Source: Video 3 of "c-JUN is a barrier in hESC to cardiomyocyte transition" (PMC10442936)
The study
The authors differentiate human embryonic stem cells (hESC) in a dish towards cardiomyocytes, using small molecules that modulate WNT signalling, and test how the transcription factor c-JUN and the histone mark H3K4me3 affect this process. One tool is CPI-455 (KDMi), an inhibitor of KDM5 histone demethylases, added to the differentiation medium.

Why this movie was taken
It is the untreated control of a pair; the other movie shows a KDMi-treated culture. It shows wild-type hESC-derived cells on day 15 of differentiation, without KDMi. Whether this dish received the solvent DMSO is not stated for the movie. Single panel, transmitted light (it looks like phase contrast; the method is not stated). No fluorescent marker is described, so the blue and brown tones are not reporters. The file has 101 frames; frame interval, total duration, magnification and scale are not given, and no clock or scale bar is visible. The exact hESC line is not stated for this movie.

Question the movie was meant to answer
What movement, if any, does the day-15 control culture show, where in the field, how strong is it, and does it repeat over time?

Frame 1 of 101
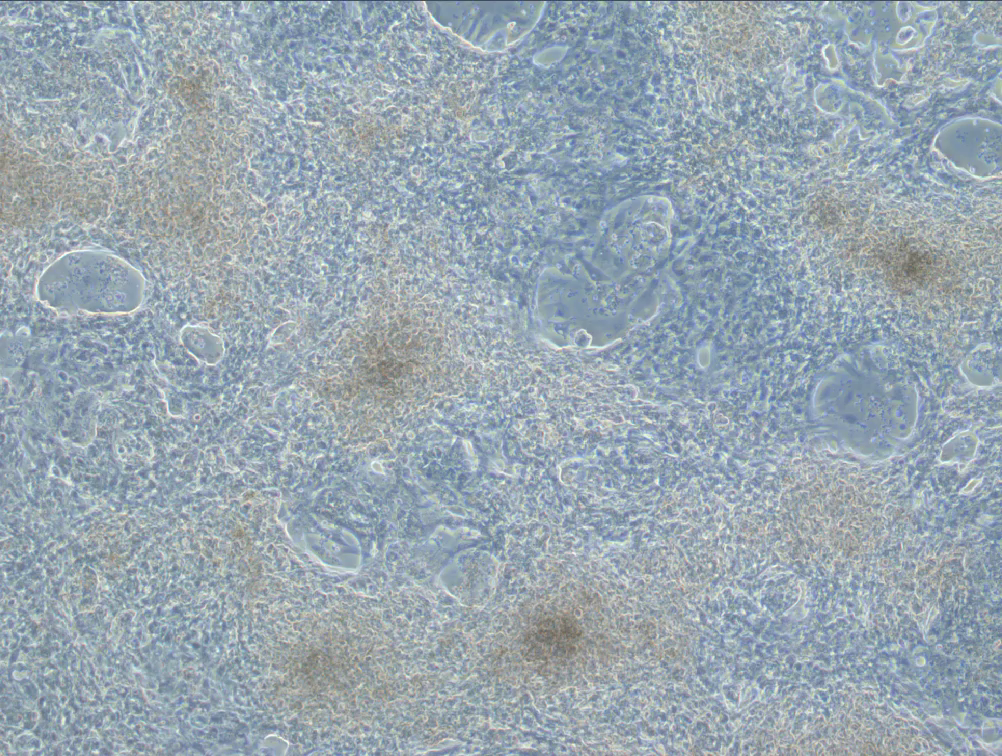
By day 15, these human embryonic stem cells have grown into a crowded, continuous sheet that should include cardiomyocytes, although nothing in this unlabelled view identifies them. In standard protocols, early WNT activation drives cells to mesoderm and later WNT inhibition steers them to a cardiac fate, usually leaving some non-cardiac cells as well. Immature cardiomyocytes depolarise spontaneously; calcium enters and, with release from internal stores, lets myosin pull on actin in the sarcomeres. Gap junctions pass the excitation between neighbours, so a coupled patch shortens together and tugs on the passive tissue around it.

This dish, without KDM5 inhibitor, sets the baseline for asking whether blocking H3K4me3 demethylation changes how well the culture becomes contractile tissue. Rhythmic, local displacement would be the functional sign of that.

The cells are packed too tightly to trace most borders, and they pile into several dense mounds that pass less light. Between these, the sheet leaves rounded openings with smooth, bright rims, probably where cells retracted under tension or never closed the layer; small granular bodies inside may be debris or loose cells. These rims will be useful landmarks for any pull. One frame cannot show beating, so contractility remains open.

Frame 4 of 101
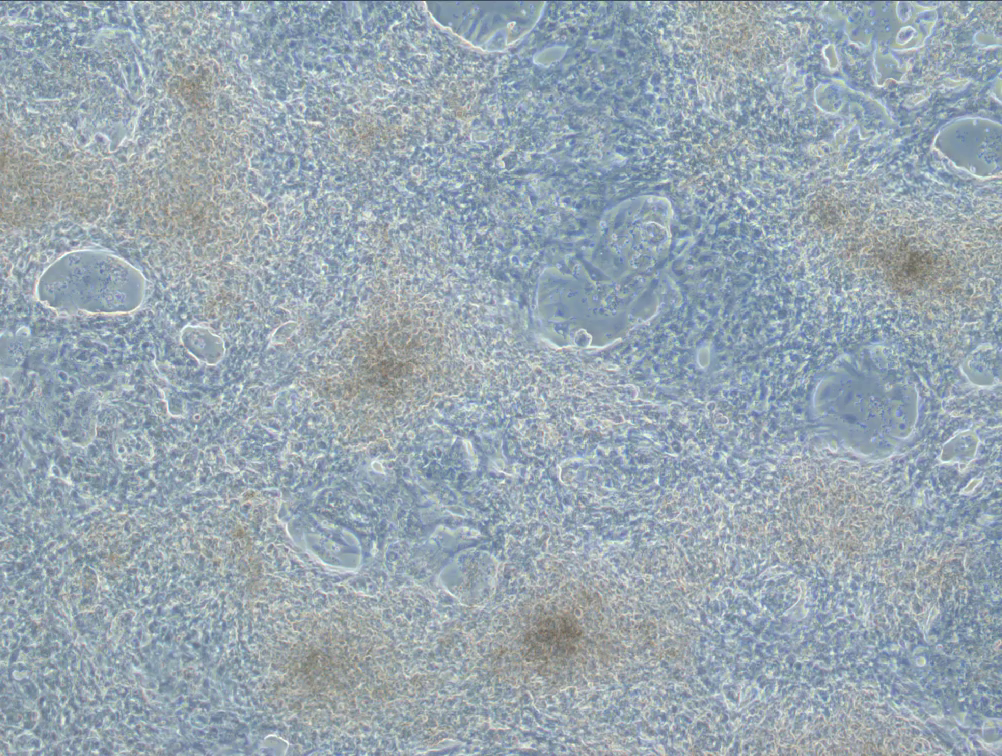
The culture stays mechanically almost quiet across these few frames. The cells bordering most openings hold their positions, and the dense mounds do not draw their surroundings inward. Only the oval opening on the far side creeps, by about a hundredth of its width, too slowly to stand out as a twitch; it could be tissue still easing after an earlier pull or a weak tug from outside the field.

This does not mean cardiomyocytes are absent. Spontaneously beating cells rest between action potentials, when cytosolic calcium is low and troponin-tropomyosin keeps myosin off actin, so a short stretch could fall entirely within that pause. With the frame interval unknown, I can't say how much of a beat cycle this covers. Other possibilities are that any contractile cells here are too few or too weakly coupled to move the dense sheet, or that this area is mainly non-cardiac. The nearly still rims now give a resting reference for judging later displacement.

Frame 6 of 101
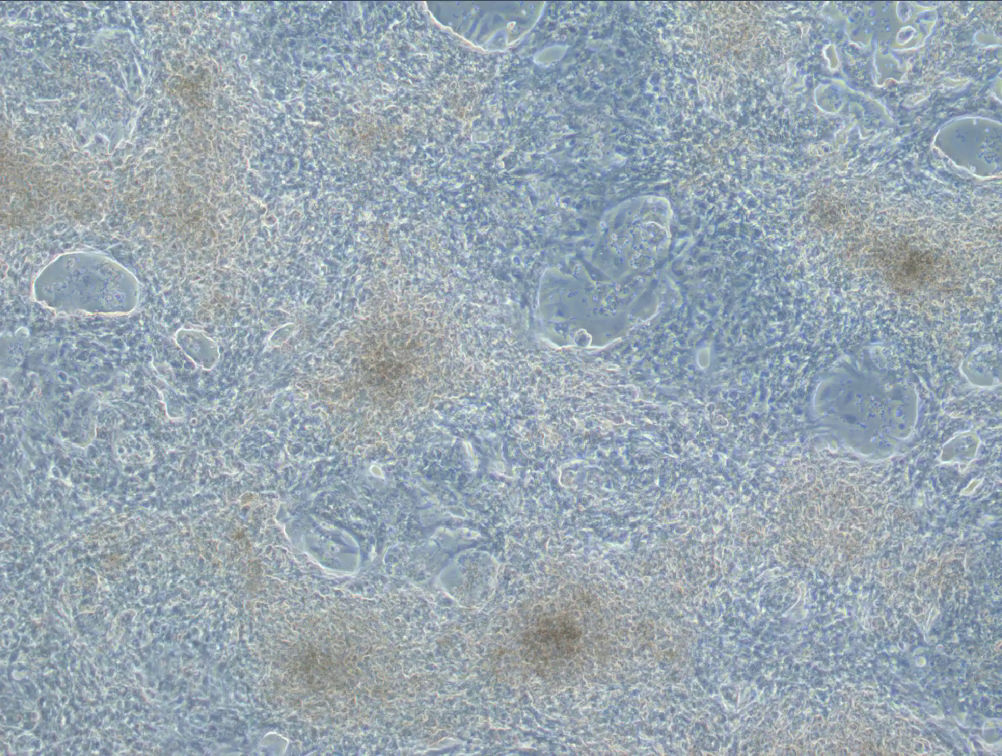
A broad part of the sheet now contracts, giving the first sign of active force in this control culture. The contraction starts at frame 5, when the dense mound beside the pair of folded openings begins to shorten and the outer rim of the large oval opening starts to move. By frame 6 that mound has lost nearly 3% of its area, drawing the folded openings toward it. The large oval opening and its smaller neighbour are carried together toward the nearby field edge, by about a twentieth of the large opening's width. The slender opening nearer the centre follows a little less, while the openings on the far side shift only by about a hundredth. This uneven motion rules out a stage shift.

The sudden onset after rest fits coupled cardiomyocytes firing in sequence, their calcium rise letting sarcomeres shorten. The shrinking mound probably generates force, whereas the openings are probably towed; the source could also lie beyond the field edge. A single non-cardiac retraction would look similar so far; relaxation and repetition would identify a beat.

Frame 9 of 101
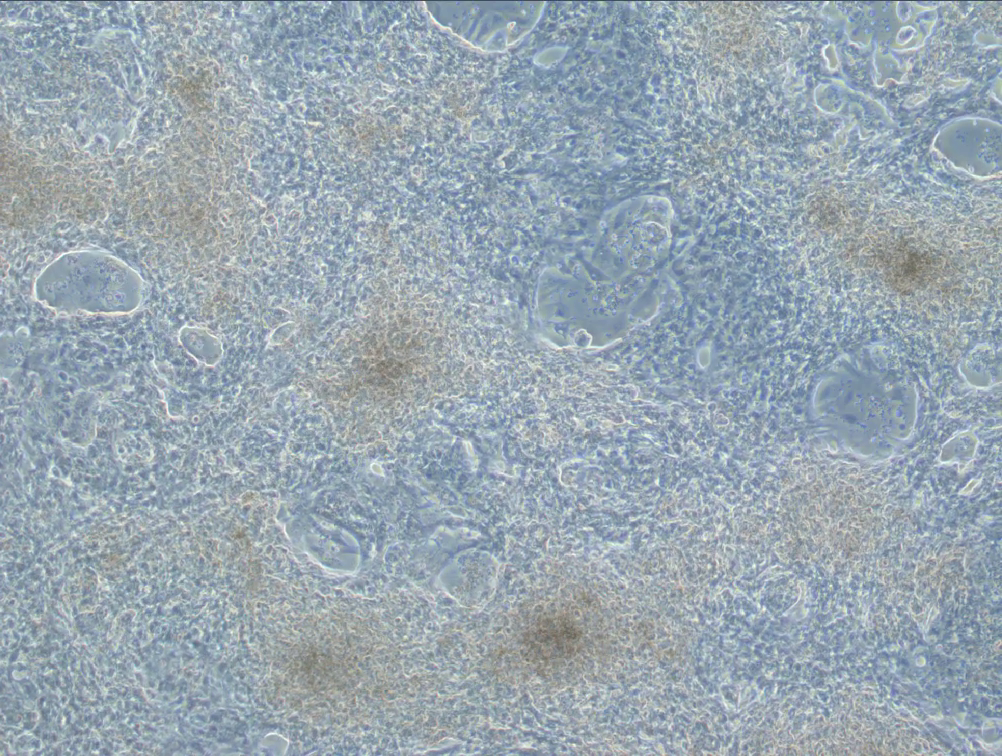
The contraction now crosses the sheet while the first-pulled openings let go, completing the first pull and release near the oval opening. The large oval opening and its smaller neighbour stay displaced through frame 7, then recover about two thirds of their travel by frame 9. The large opening's inner rim recoils more than its outer rim, so that opening widens as strain leaves the tissue around it. At frame 8 the tissue on the far side, which had been stretched by about 1%, abruptly shortens to slightly less than its resting area, and the far oval opening jumps back with it.

This overshoot suggests that far-side cells contract in turn, about three frames after the first mound, and help pull the oval pair back. Relaxation probably contributes too, as SERCA pumps and sodium-calcium exchange clear cytosolic calcium and cross-bridges let go. The mound that shortened first is still mostly contracted at frame 9. The reversal weakens the idea of a lasting non-cardiac retraction, but one cycle doesn't establish rhythm.

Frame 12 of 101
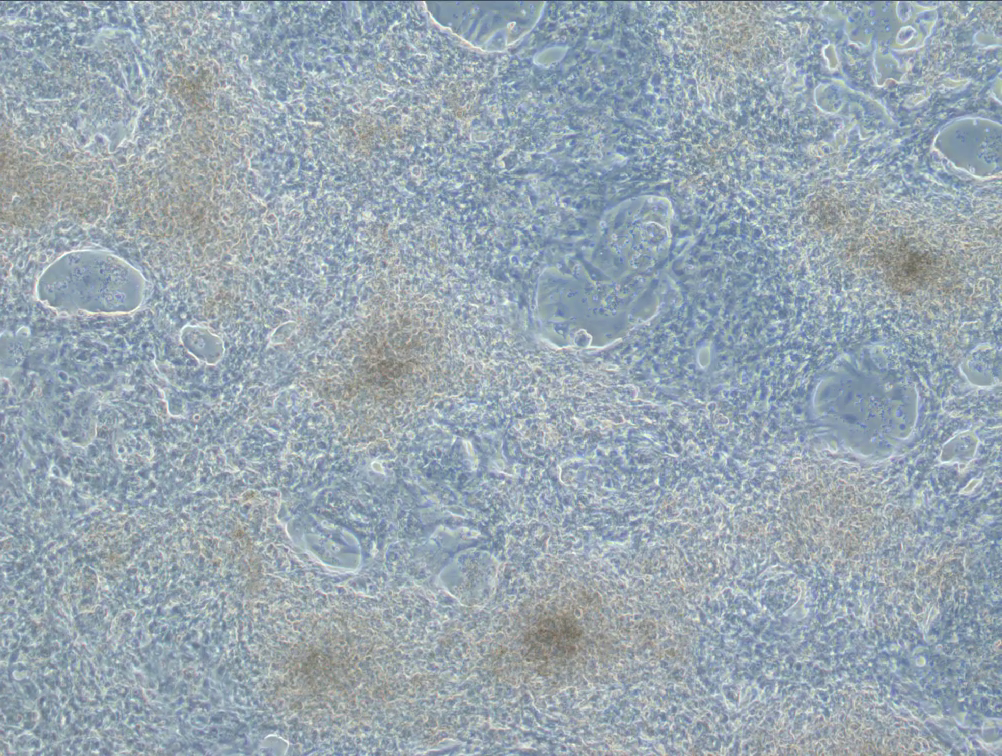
The sheet finishes relaxing and settles back toward rest, with no second contraction yet. The large oval opening and its smaller neighbour creep back toward the centre of the field after frame 9, by only about a fiftieth of the large opening's width. The mound that shortened first relaxes later: it regains its last 2% of area between frames 9 and 12, and the folded openings beside it slide back. Far-side openings move little.

Relaxation therefore does not end everywhere at once. The slow tail near the oval pair fits the last cross-bridges detaching as calcium falls, with viscous drag in the crowded sheet probably delaying elastic recoil; the movie can't separate these two. The longer shortening at the mound could reflect a longer calcium transient there, or simply more contractile cells holding tension. The pause now reached is what diastole would look like in spontaneously beating cardiomyocytes, while they slowly depolarise toward the next threshold. Whether the contraction repeats remains open.

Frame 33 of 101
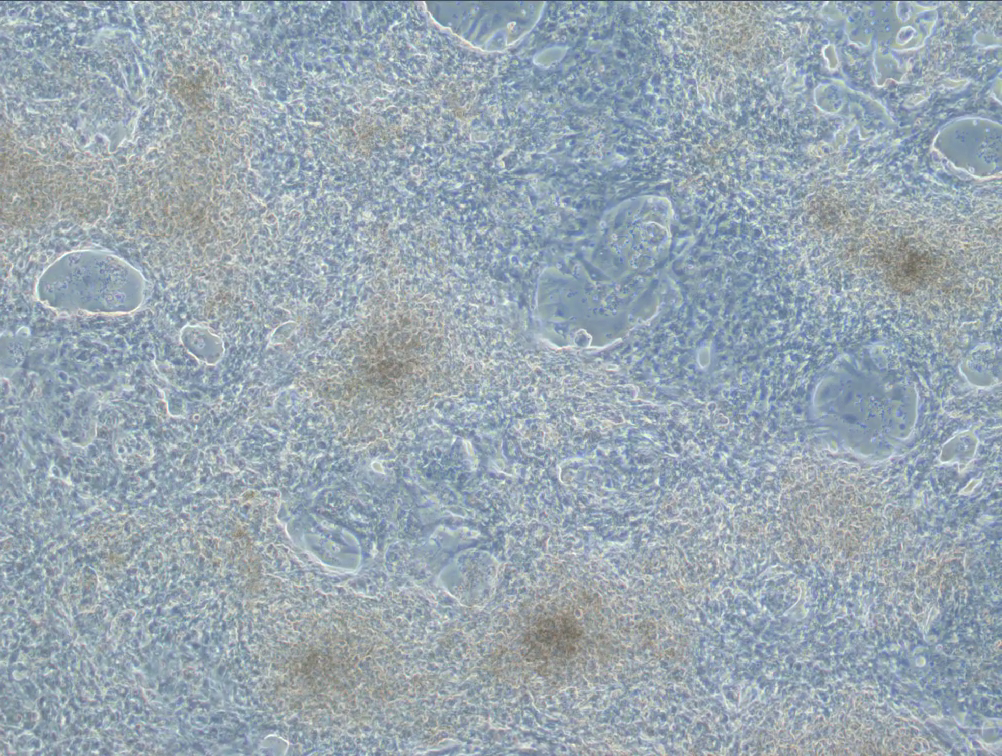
The culture contracts twice more, so it now shows a repeated beat, which a one-off retraction would not explain. The mound beside the folded openings shortens again from about frame 15 and then from 26, ten to eleven frames apart. Each time the large oval opening and its smaller neighbour are pulled toward the nearby field edge, about as far as before: displaced at frames 16 to 18 and back to rest by 23 to 25, then displaced from 26 to 29 and recoiling over 30 to 32.

The slender opening peaks about a frame after the smaller neighbour in each beat. Cells beside the round opening on the far side travel later still, by as much as the oval opening, and far-side tissue then shortens about three frames after the mound in one beat and four in the next. Coupled cardiomyocytes would produce such a moving front, although mechanical pull adds to it. Contraction is thus not confined to one patch.

By frame 33 the rims match their frame 12 resting positions, so the sheet deforms elastically, without visible remodelling.

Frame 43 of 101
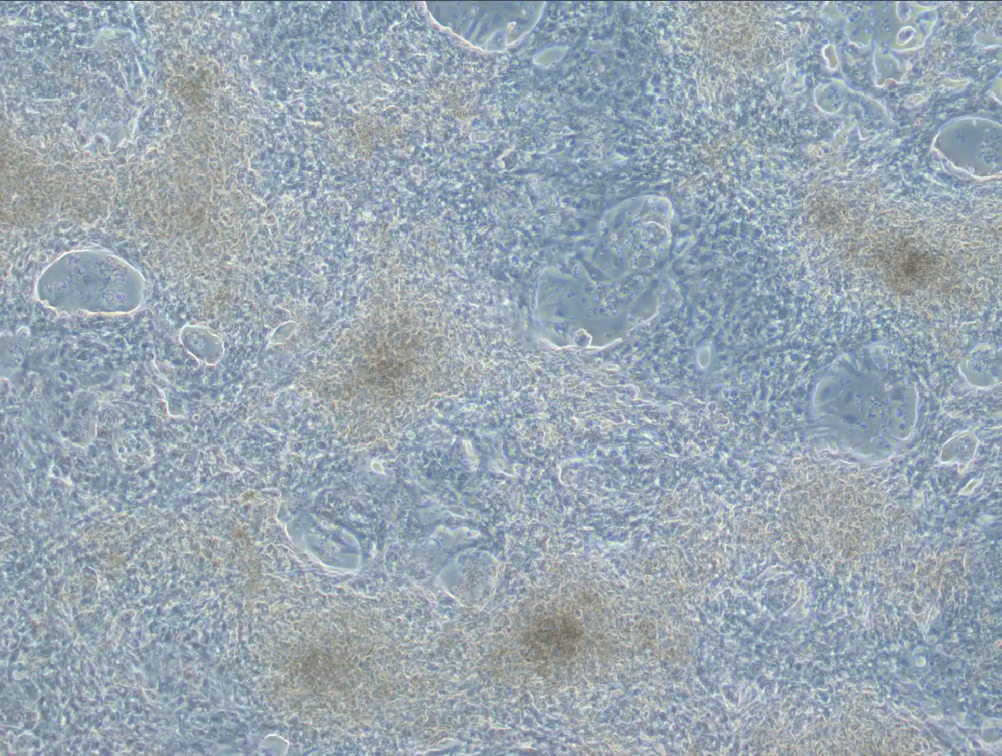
The sheet beats a fourth time, about ten frames after the last, as a fairly regular pacemaker would drive it. The mound beside the folded openings shortens at frame 36. The large oval opening and its smaller neighbour start to move then but drift more gradually than before, reach full displacement around frames 38 to 40 and are nearly back by 43.

The front now crosses the sheet more slowly. The slender opening peaks at frame 40, and far-side tissue, including cells beside the round opening, shortens and springs back only at 40 to 42. That is about five frames after the mound, compared with about three in the first beat. The leading cells keep time while those further along respond later. This favours progressively slower conduction over a fixed viscoelastic delay, perhaps because downstream cells have not fully recovered when the next excitation arrives; no voltage signal tests that.

The pull on the oval pair is about as strong as before, and the rims return close to their frame 33 positions, so the cells still cycle reversibly.

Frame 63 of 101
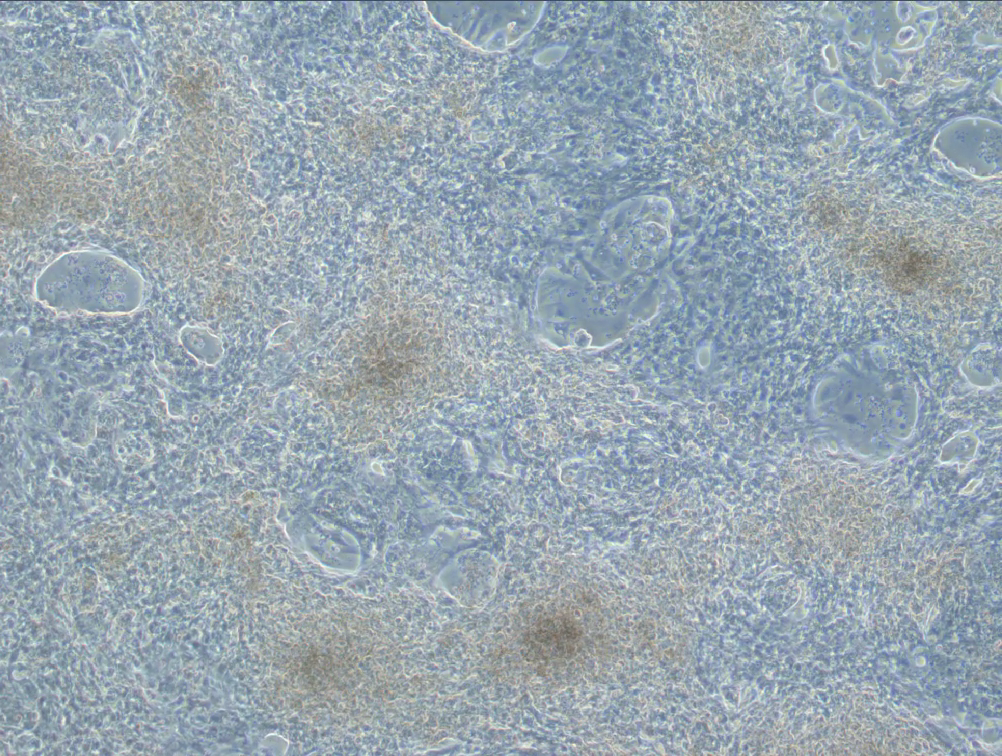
The leading cells beat on time twice, but the far tissue seems to follow only once, suggesting a conduction failure within the sheet. The mound beside the folded openings shortens at frame 46, relaxes almost fully by 56 and shortens again at 57. After the first of these, the large oval opening and its smaller neighbour move slowly to full displacement by about frame 50 and stay there, easing only gradually. Far-side tissue remains stretched, by 1 to 2%, and does not shorten in turn. After the second, it shortens at frame 58, only about one frame behind the mound, and the oval pair recoils instead of being pulled again.

A delay that grows from beat to beat, then a dropped response, then a quick one resembles Wenckebach-type block: rested cells conduct faster. Non-conducting cells between contractile areas could favour it, as fibroblast-rich tissue does [PMC6438583]. Prolonged contraction or a second pacemaker remains possible.

At frame 63 the oval pair is still one to two percent of the large opening's width short of rest.

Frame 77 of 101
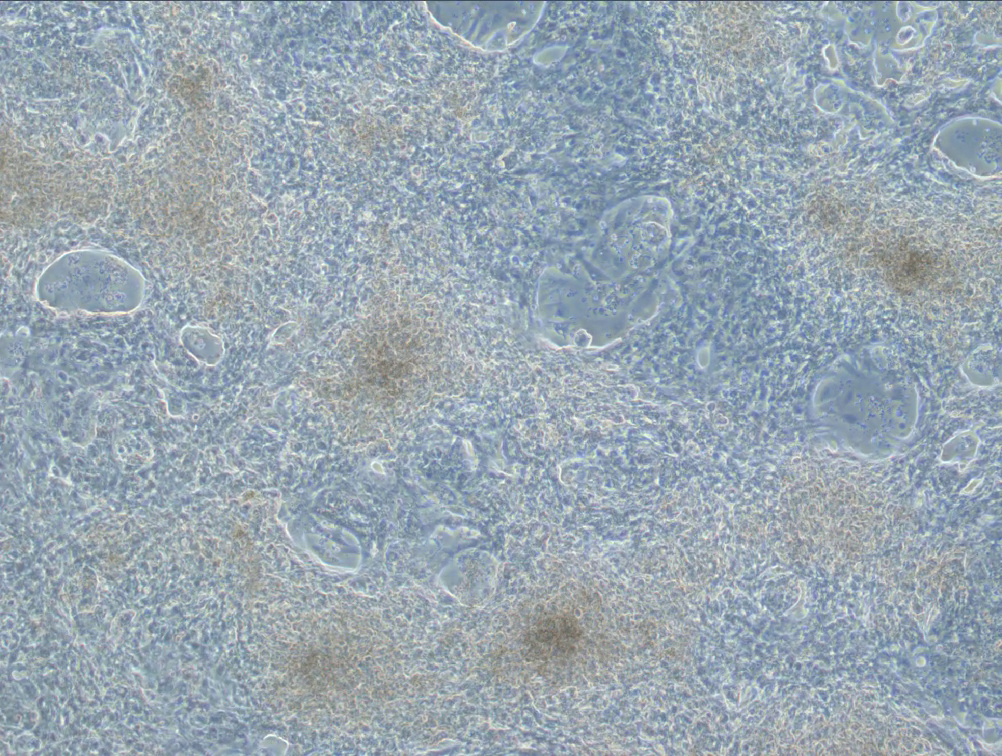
The far tissue follows the leading cells again, so the apparent conduction failure was temporary. The mound beside the folded openings shortens at frame 67, ten frames after its last onset. The large oval opening and its smaller neighbour are near rest at frame 65, displaced at 68 to 70, mostly back by 72, and creep further toward the centre by 75. They begin to lean toward the field edge at frame 66, just before the mound shortens, so some cells pulling on them may lie outside the field.

The slender opening is about half displaced at frame 68 and peaks at 70, and far-side tissue shortens at 70 to 71, about three frames after the mound. A delay close to that of the first beats suggests that excitability has recovered. Cells beside the round opening travel less than in the second to fifth beats, perhaps because both sides now pull more evenly.

By frame 77 the mound is relaxed and the openings lie slightly closer to the centre than at 63, completing the release.

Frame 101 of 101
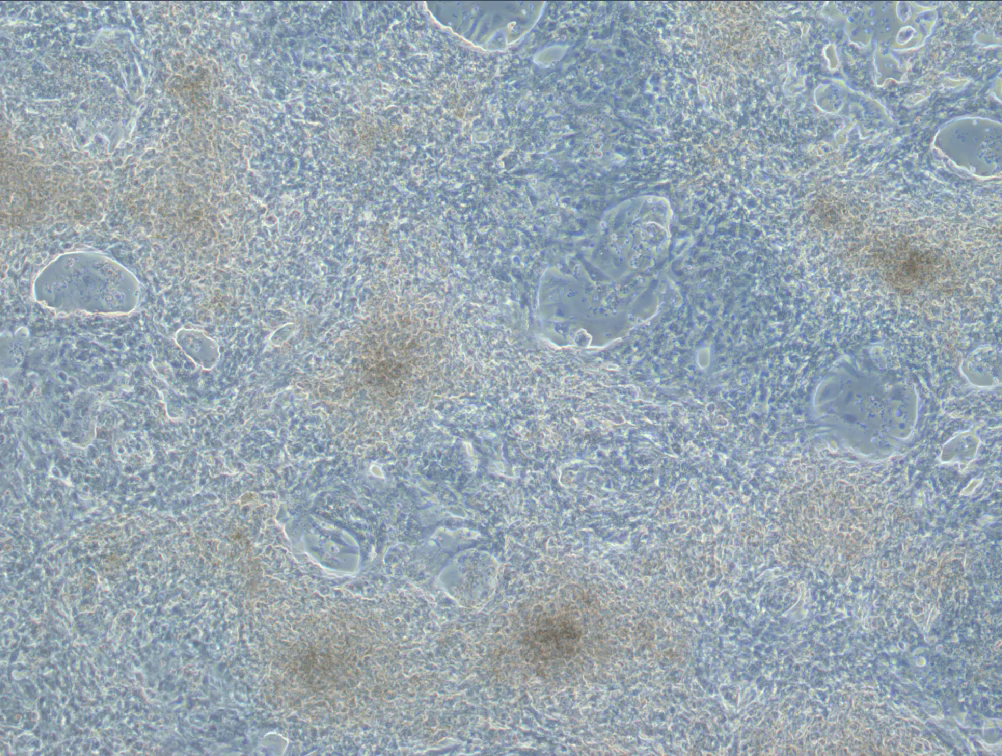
The sheet ends the movie in another contraction, so control cells keep beating spontaneously without visible fatigue. The mound beside the folded openings shortens at about frames 78, 88 and 99, making ten onsets in all. The large oval opening and its smaller neighbour are pulled at 79 to 81, recoil by 83, are pulled again at 89 to 92, recoil over 93 and 94, and are drawn toward the field edge once more over 99 to 101. The quick pull and slower final release again fit calcium-triggered shortening followed by calcium clearance and elastic recoil.

The slender opening peaks at 81 and 91 to 92 and is already well displaced at 101. Far-side tissue shortens about three frames after the mound in both completed beats, so every wave now seems to get across. This steadiness accompanies slightly longer intervals, ten to eleven frames, which may give downstream cells time to recover.

The large opening's inner rim moves about twice as far as its outer rim, narrowing it by about 3%, so the tissue is strained as well as towed.

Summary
By day 15 the culture forms a dense, connected sheet that contracts spontaneously and repeatedly. Coupled cardiomyocytes are the likely source: calcium entry and release would trigger sarcomere shortening, and calcium clearance plus elastic recoil would restore rest. No marker identifies these cells or reports calcium or voltage.

Each beat appears first in the dense mound beside the folded openings and along the nearby field edge, then crosses the sheet. Ten onsets occur, near frames 5, 15, 26, 36, 46, 57, 67, 78, 88 and 99, about 10 to 11 frames apart. The mound loses nearly 3% of its area each time. The large oval opening and its smaller neighbour are towed toward the edge, while tissue ahead of the front is stretched and then shortens in turn. The openings return close to their starting positions between most beats, so the sheet deforms reversibly.

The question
The movie answers this clearly: the control culture beats repeatedly and almost regularly at its leading side. The large oval opening moves by about a twentieth of its width. Motion is strongest around the oval, small and slender openings, but it is not confined there: cells beside the round far-side opening travel as far in some beats (frames 18 and 29), and the far oval opening shifts by one to two percent of its width. The lobed central opening hardly moves. Local area changes are only a few percent. Absolute rate and speed cannot be given without a frame interval, force is not measured, and the first cells to fire could lie beyond the field edge. The paired KDMi movie shows larger travel over more of its field, but one field of each cannot attribute this to KDMi.

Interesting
First, far-side tissue shortens about 2.6, 3, 4 and 5 frames after the mound over the first four beats, fails to follow the fifth, then follows the sixth after only about one frame. The leading mound relaxes and beats normally meanwhile, so repeated frames do not explain the long hold at the oval pair. A Wenckebach-like conduction block would fit; a competing pacemaker or prolonged contraction is possible. I am confident of the timing, less so of the cause. Voltage imaging would decide.

Second, contraction travels as a front over several frames. Slow conduction is plausible at this age: in another human embryonic stem cell cardiomyocyte monolayer, conduction rose from about 35 mm/s at day 18 to 120 mm/s at day 28 [PMC5339708]. Mechanical pull also spreads through the sheet. Voltage imaging with blebbistatin would show whether excitation keeps the same delay without motion.

Third, tissue is compressed on the leading side while its neighbours stretch, and the large opening's inner rim moves about twice as far as its outer rim. Sequential contraction of connected regions could cause this, as could patches of stiff or non-cardiac tissue. I am sure of the strain but not its cause. Troponin T staining of the same field would test it.

